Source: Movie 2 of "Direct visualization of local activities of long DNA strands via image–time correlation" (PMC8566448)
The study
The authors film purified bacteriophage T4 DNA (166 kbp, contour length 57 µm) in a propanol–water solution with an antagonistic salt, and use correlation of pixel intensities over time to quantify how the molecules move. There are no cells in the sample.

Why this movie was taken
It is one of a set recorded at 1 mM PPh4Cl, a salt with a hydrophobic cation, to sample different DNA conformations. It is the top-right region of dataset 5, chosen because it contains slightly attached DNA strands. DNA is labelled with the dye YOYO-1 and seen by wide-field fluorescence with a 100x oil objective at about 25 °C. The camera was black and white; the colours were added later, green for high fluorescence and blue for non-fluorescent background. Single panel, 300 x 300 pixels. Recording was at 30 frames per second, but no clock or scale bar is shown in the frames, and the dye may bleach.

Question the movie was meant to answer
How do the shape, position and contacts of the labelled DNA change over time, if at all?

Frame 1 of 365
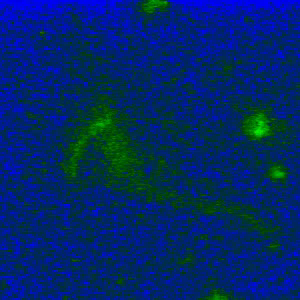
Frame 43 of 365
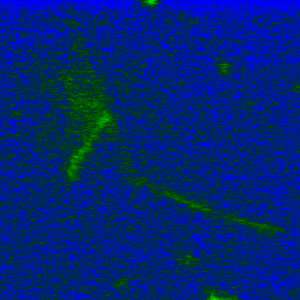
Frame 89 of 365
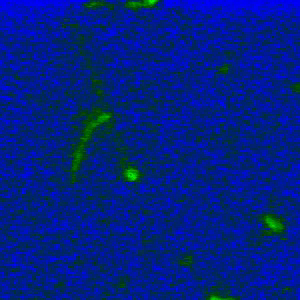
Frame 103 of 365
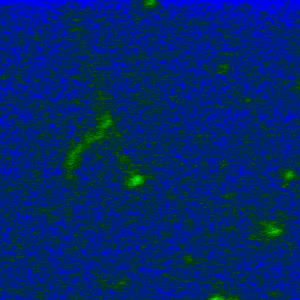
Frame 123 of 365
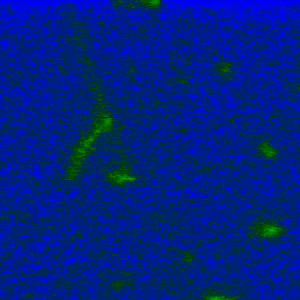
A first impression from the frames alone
Taut DNA strand parts mid-length and both halves recoil into coils that stay anchored. Seen: the strand is curved at frames 21-32 and nearly straight at 42-43. By 53 the middle is empty and compact DNA lies near each former end. The notes place the gap opening within one frame (50-51), with summed signal largely kept. Inference: a loaded strand was cut, and each half recoiled entropically onto a surviving contact. Established: YOYO-1 with light promotes strand breaks, and a stretched polymer recoils when released. The straightening just before failure is unexplained: tension may have helped, or the timing is chance. The two halves also seem to recoil at different speeds (about 0.1 s and 0.2 s in the notes), which could reflect different lengths, drag near glass or direction relative to the flow.

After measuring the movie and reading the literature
Held DNA strand snaps; halves recoil to anchors
In this movie one dye-labelled DNA strand held at two points breaks near its middle between two video frames and both halves shrink back onto their attachment points, as the paper's own Figure 6 already shows, but the claim that it pulled straight just before breaking does not hold up.

Three parts of the first reading do not stand. The strand did not tighten before it snapped: it straightens and bows throughout, is straightest at frames 26 and 33-36, and bows by about 9 pixels at 46-47. The two halves do not recoil at measurably different speeds: 2.08 +/- 0.23 and 2.72 +/- 0.52 frames, the far half nominally slower at every threshold that could be fitted. And the clock is off: three figures give about 15 frames per second for the decoded files, so those times are about 0.14 and 0.18 s.

The break itself is real. A long piece of T4 DNA runs from a bend near a bright kink to a contact far to the lower right. In frame 50 it is one faint line; in frame 51 its middle is empty and two free tips are about 57 pixels apart. Each then retracts and DNA gathers at each contact. Signal after the break is 0.90 or 0.97 (+/- 0.04) of that before, depending on the background used: a large loss is excluded, a small one is not. The kink does not move and the thin neighbouring segment keeps its brightness, so the bend was a contact that held.

The same two-sided mid-length break is seen in 1 of 3 other movies opened, Movie 7 (signal ratio 0.98-0.99), so in 2 of 4 movies. There the tips retract more slowly and the exponential fit largely fails, so no common recoil time can be claimed. Movies 9 and 1 fail near an end, where release and breakage look alike.

Scission and outward recoil are what is seen. The cause is untested: it needs light doses, an oxygen scavenger and an unlit control, and none exists here. Breakage by dye and lamp light is the likely cause, because YOYO-1-stained T4 molecules have been filmed breaking under a fluorescence microscope (PMC5561226). That the recoil is purely entropic was not tested against a chain model either. A weak join between two molecules remains a minor rival.

The paper already shows the event: Fig. 6 prints the gap, the supplement says the region was chosen for the disconnection, and Figs 13 and 16 show the others. Left over are recoil timing, signal balance and an inconsistent dimming before the break. None is a new kind of result; interest is low.

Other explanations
1) Two molecules joined end to end, or overlapping, that part at mid-strand. For: contacts between molecules occur in this sample; a weak join would look the same as scission once open. Against: no bright overlap at mid-strand in averages before the break and no slow slide. About 8%. 
2) Mechanical overload alone. For: both ends are held. Against: bowed, not straightest, before failure; no measurable slackening of the next segment. Thermal or weak-flow forces do not break intact duplex (established knowledge). Under 3%; tension may still open a nicked site. 
3) Focus loss. Against: both halves stay visible and brighten; gap persists over 50 frames. Under 1%. 
4) Bleaching of the middle. Against: abrupt, with signal gathering at the ends. Under 1%. 
5) Release from a contact. Would give one free end, as in Movie 9. Under 2%.

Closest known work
Nearest: PMC8566448 (source, opened), which prints this event (Fig. 6) and a twin (Fig. 13). Left over: recoil time, signal balance and the missing straightening, none of them a new kind of result. 
PMC5561226 (opened at passages): real-time double-strand breakage of single YOYO-1-stained T4 DNA under fluorescence light, two-step nick kinetics, slowed by DMSO; shares an author (Yue Ma) with the source. Differs: molecules in solution, no two-ended tether or recoil in the passages read. 
PMC6473708 (review, opened at passages): recoil of stretched tethered DNA, longest relaxation time rising as contour length to the power 1.66. Differs: force removed, no cut. 
PMC6868158 (opened at passages): dyes of this kind break DNA under light; real-time cutting of tethered lambda DNA. Differs: mainly enzyme cutting. 
PMC4557362 (abstract opening only): dye dissociation depends on tension; background.

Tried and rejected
Straightness as a warning sign: rejected. Unequal recoil of the halves: not significant, and not testable in Movie 7 where the far fit fails. A shared recoil time: Movie 7 is slower and poorly fitted. Slack passed to the thick left arm: offset 6.2 px at frame 51 against 1.9 at 50, but 7.1 at frame 40, up to 11.4 elsewhere, and equal means before and after (5.5, 5.6). Dimming before the break: inconsistent over three strands. A first strip with a misplaced axis was redone.

